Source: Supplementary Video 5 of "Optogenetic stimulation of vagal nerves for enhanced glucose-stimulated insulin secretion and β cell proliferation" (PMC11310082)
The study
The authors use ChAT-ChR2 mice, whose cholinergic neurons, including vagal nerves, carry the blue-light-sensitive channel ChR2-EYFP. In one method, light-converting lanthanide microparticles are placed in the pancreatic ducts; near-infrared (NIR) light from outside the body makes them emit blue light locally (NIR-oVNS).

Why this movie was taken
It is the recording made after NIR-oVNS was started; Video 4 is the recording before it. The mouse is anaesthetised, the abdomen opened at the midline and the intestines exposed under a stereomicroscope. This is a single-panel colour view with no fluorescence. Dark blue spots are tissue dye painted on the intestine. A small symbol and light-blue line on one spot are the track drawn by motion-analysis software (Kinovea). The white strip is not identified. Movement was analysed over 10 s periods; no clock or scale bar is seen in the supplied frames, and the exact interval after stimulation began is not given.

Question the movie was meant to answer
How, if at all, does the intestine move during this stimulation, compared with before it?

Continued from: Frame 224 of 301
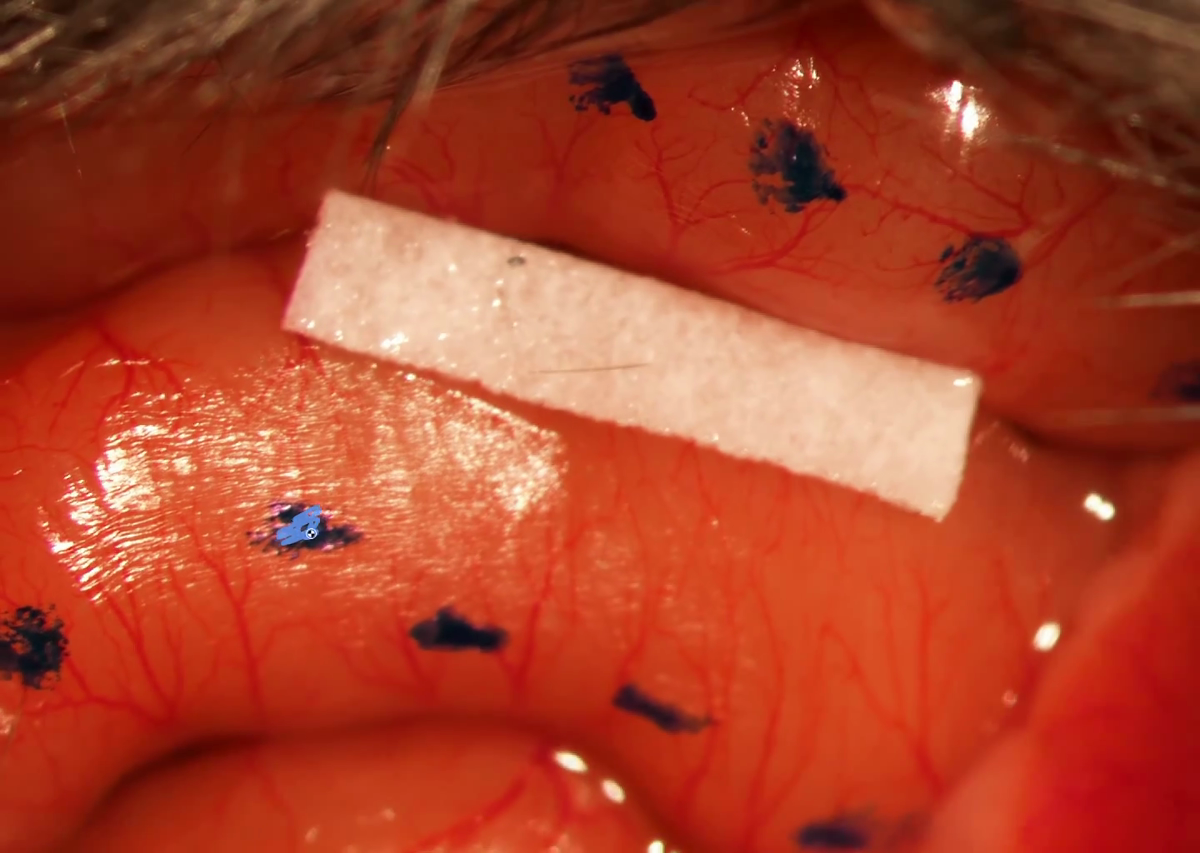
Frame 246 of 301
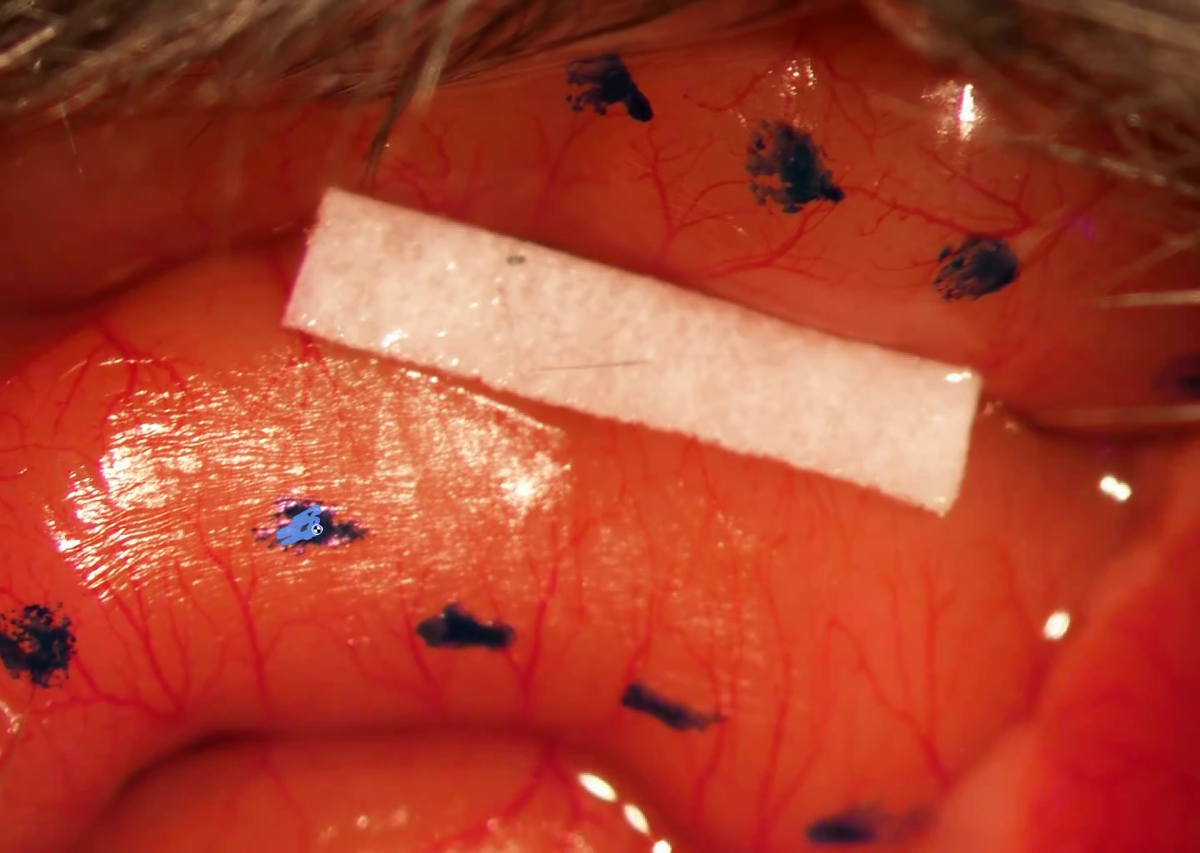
The central loop finishes its elastic recoil and then all but rests between breath-like rocks. Its marked wall advances quickly over the first few frames and then only creeps, making good the small shortfall I noted last time. At the end it slips back with the neighbouring loop and strip, close to when the next slide is due. This is probably a breath beginning, since the same small slip preceded the last one.

The adjoining loop inside the bend follows a different course. Its rim glints lengthen and migrate steadily toward the bend through the quiet phase, without turning when the other walls slip back. This continues the trend of the previous quiet phase, so the wall is probably still rolling or sinking slowly as well as being rocked. Emptying, relaxation or mesenteric pull remain possible.

Central dye spacing holds within a few percent and no ring forms, so neither muscle layer visibly shortens, and vagal drive remains unproven.

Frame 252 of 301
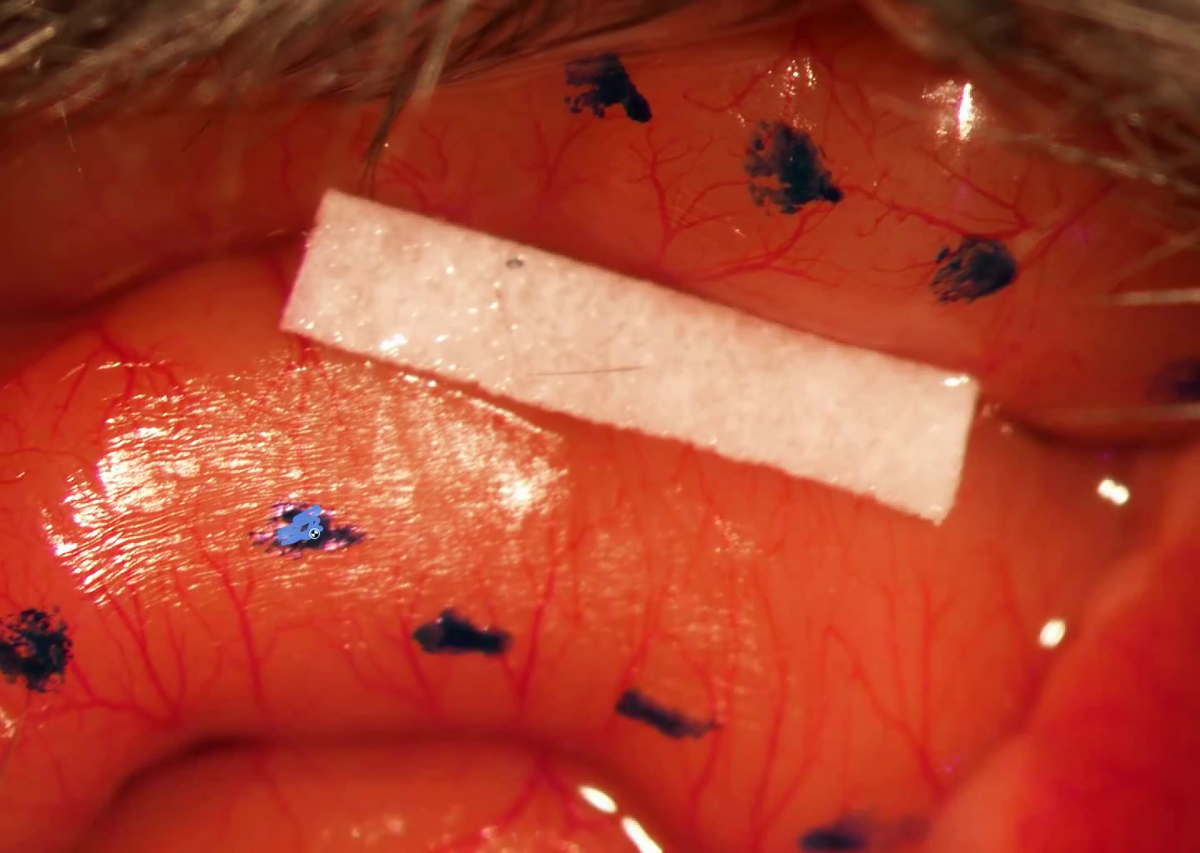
The small slip I thought was a breath beginning has grown into a full breath-like rock, and recoil is well under way. Both loops slide along the central loop's axis for about three frames, turn, and start back within a frame or two. The turnaround comes close to the usual interval after the last one, and the neighbouring loop travels nearly as far as the central loop, so a push shared through the abdomen remains the best explanation.

The axial slide has mostly reversed, but less of the sideways shift has. The central dye marks still sit slightly inward, away from the neighbour, with a little more offset nearer the bend. The adjoining loop's rim glints stay displaced the same way, so that wall may be sinking or tilting and carrying the central loop, although recoil is unfinished.

Dye spacing stays nearly constant and no ring forms, so neither muscle layer visibly shortens, and vagally driven contraction remains unshown.

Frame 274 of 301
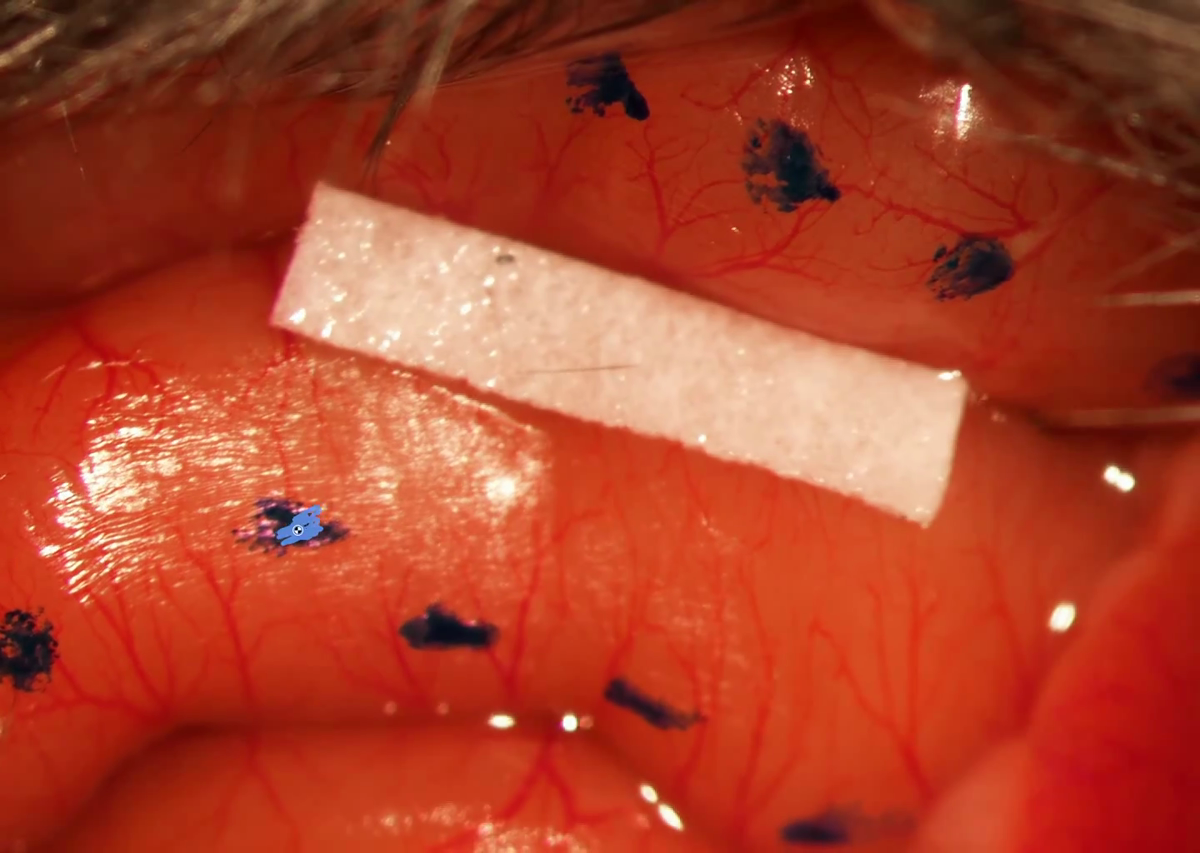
The central loop completes its recoil, then slips slowly back along its axis through the quiet phase, by about a tenth of a millimetre if the strip is the 5 mm reference marked in the pre-stimulation recording. Its neighbour barely follows. A weaker backward creep ran through two earlier quiet phases, between the first and second slides and before the sixth, so this looks like a recurring slow motion growing larger, not a new one. The sideways offset in my last note is mostly recovered first, so it belonged largely to the unfinished breath; a fresh inward drift then accompanies the slip. A faster last step, shared by both loops, arrives about when the next slide is due and is probably a breath beginning.

During the slow slip, the adjoining loop inside the bend changes most. A new glint appears on its rim after the recoil, moves toward the central loop and splits, while the border between the two loops shifts the same way by less. Rolling or slight bulging now fits better than the sinking I proposed. Incoming contents, changed tone or mesenteric pull could do this and nudge the central loop, although fluid in the crease may exaggerate it.

Central dye spacing holds within about two percent and no ring forms, so active shortening and vagal drive remain unshown.

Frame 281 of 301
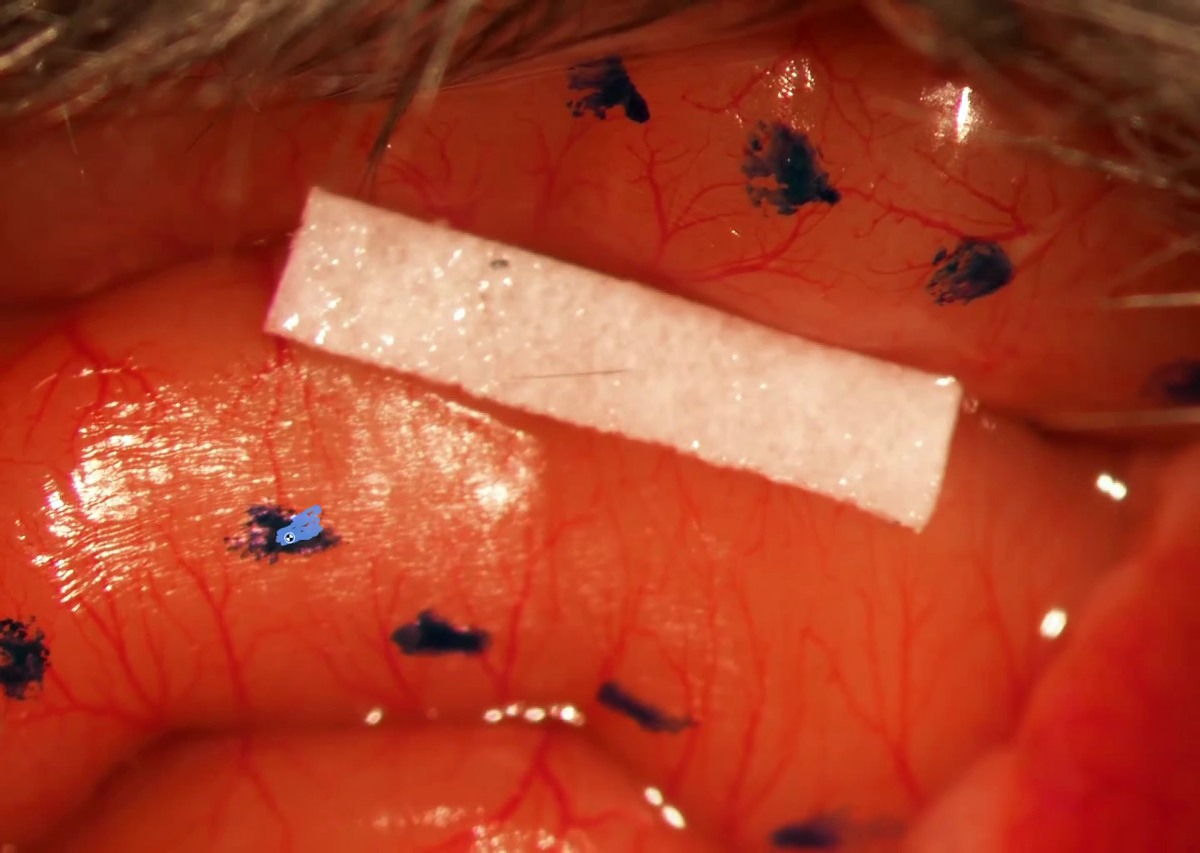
The suspected breath has come through: the final small step in my last note was its start. Both loops slide back along the central loop's axis for about three frames, stay near the turning point for a frame or two, then recoil. The turnaround falls roughly the usual interval after the last one, which again favours breathing over a contraction in either loop.

Recovery is uneven. The neighbouring loop is already about where it started, while the central loop has regained only around half its slide and still sits slightly inward. It is probably held more loosely by its mesentery and returns later, as after earlier breaths.

The rim glints of the adjoining loop break into a beaded row and do not re-form during recoil, yet the border between the loops hardly moves. A disturbed fluid film or fine serosal rippling explains this as well as the bulging I favoured, so that idea is weaker.

Central dye spacing is preserved and no ring forms, so no active shortening or vagal effect is shown.

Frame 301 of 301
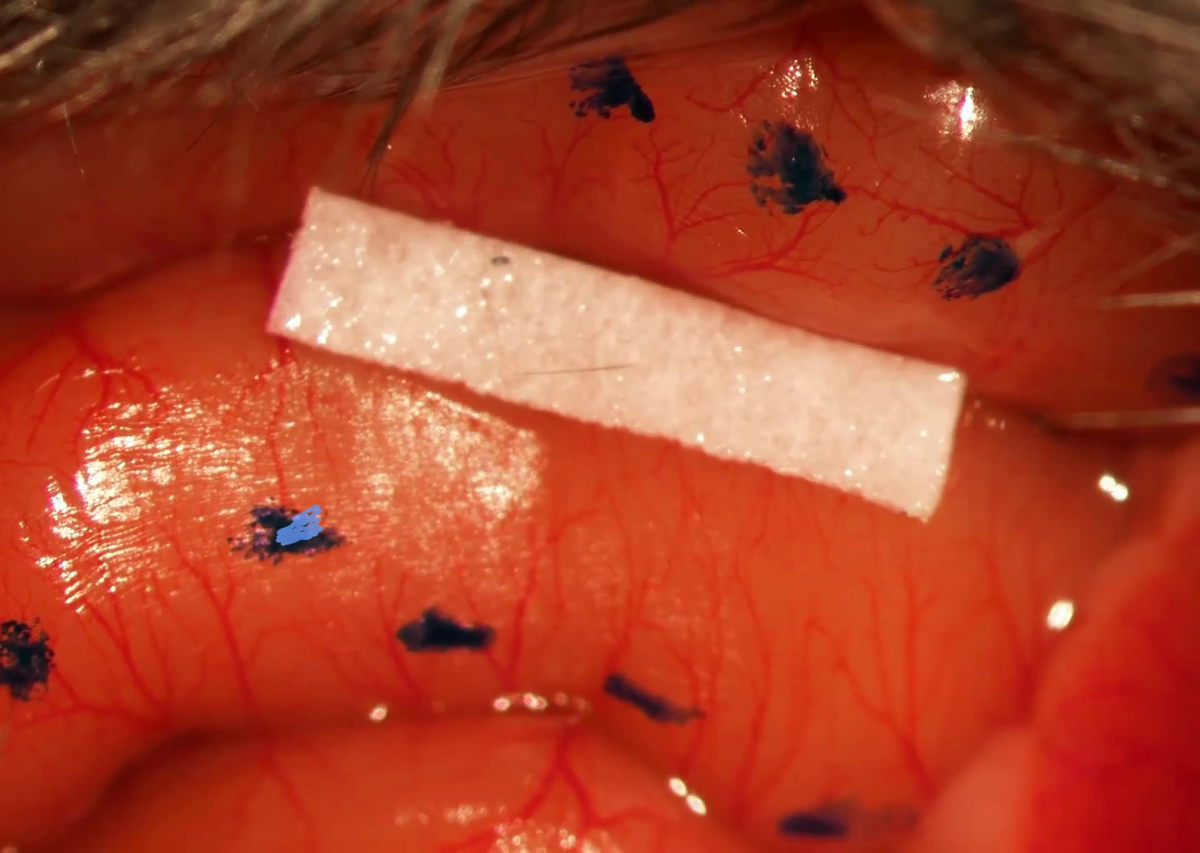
The central loop finishes its recoil from the last breath and then nearly rests. Axial recovery comes mostly in the first few frames. The sideways offset returns slightly later, and only toward the bend; the tracked wall keeps its inward place, so the loop has pivoted a little on its mesentery. The neighbouring loop also advances a little farther before stopping, so I overstated how complete its recovery was. Some glints around the bend slip back at the end, but the dye marks barely follow, so a new breath is not established.

The adjoining loop's beaded glints stay split and shift with the wall, which weakens bulging further. Central dye spacing holds within about two percent and no ring forms.

The track ends as a compact patch because two rhythms retrace one place: the breath-like rock, and a slower swing whose inward turns, near frames 70, 180 and now, lie about four breaths apart. That swing is too regular for simple settling. Slow contractions in adjoining loops could drive it, though a breathing-linked mechanical beat could too, and no propagating contraction is visible in the marked wall. Whether NIR-oVNS altered either rhythm requires Video 4, with the two separated.

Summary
Intestinal circular muscle narrows the tube and longitudinal muscle shortens it. Interstitial cells of Cajal pace both layers, and enteric neurons, under vagal influence, gate contraction. In this movie the exposed gut mostly rocks passively. Ten shared slides and recoils turn around near frames 28, 54, 83, 109, 139, 166, 192, 221, 250 and 278, about every 28 frames. If 301 frames span 10 s, that is about 65 per minute, within the 40–90 used to set isoflurane depth in mice (PMC10769950). Fur at the wound edge moves with each rock, which supports breathing.

A slower swing underlies the rocking. Between breaths the central loop lies inward near frames 65–80, 178 and 296, and toward its neighbour near 20, 130 and 240: about 110 frames per cycle, or 16 per minute. Its bend sharpens by about five degrees near frames 60 and 182, and less near the end. Central dye spacing changes by only about 3 percent and no contraction ring forms. From about frame 36 a glow flashes every sixth frame, probably the stimulating light, pulsed at about 5 per second.

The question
During NIR-oVNS the intestine moves repeatedly, mainly as whole loops carried by breathing (for example frames 50–55, 162–167 and 218–224), with a slow swing and bending that might include active tone (frames 31–61, 85–130 and 142–162). I saw no propagating or ring contraction and no clear longitudinal shortening. Video 4, the same loops before stimulation, looks much the same: it rocks every 27 frames, swings with a period near 110 frames and a similar size (fitted amplitude about 0.1 mm, against 0.08 mm here), and moves its middle mark along 4.2 mm of path in 10 s, against 4.0 mm here. So these two recordings show no clear rise or fall in movement. They are 10 s windows from the same preparation and hold only three slow cycles each, so a small or delayed effect is not excluded. Video 3, under direct LED light, shows that a large movement would be seen: there a loop shifts by more than a millimetre if its strip is also 5 mm, and mark spacing falls by several percent.

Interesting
First, the slow swing is rhythmic before and during stimulation, yet slower than the 37 contractions per minute reported for isolated mouse intestine (PMC7817771). Cooling or anaesthesia might slow the pacemaker, but four breaths last almost as long, so a mechanical beat is possible. Confidence is good for the rhythm, low for its source. Changing the ventilation rate, with serosal electrodes and atropine, would test it.

Second, the loops share the rocking unequally: the neighbour sometimes lags and sometimes nearly matches the central loop. Mesenteric tethering may differ and loops may slip past each other. I am confident of the motion, less of the cause. Tracking both loops with a respiratory trace would test it.

Third, the light is probably being delivered, yet movement stays similar. Light made in the pancreatic ducts may not recruit fibres to this segment, or the response may be slow or balanced by inhibitory neurons. The flashes show light, not nerve activity, so confidence in any of these is low. Vagal or pancreatic nerve recording, longer windows, and light and genotype controls would separate them.

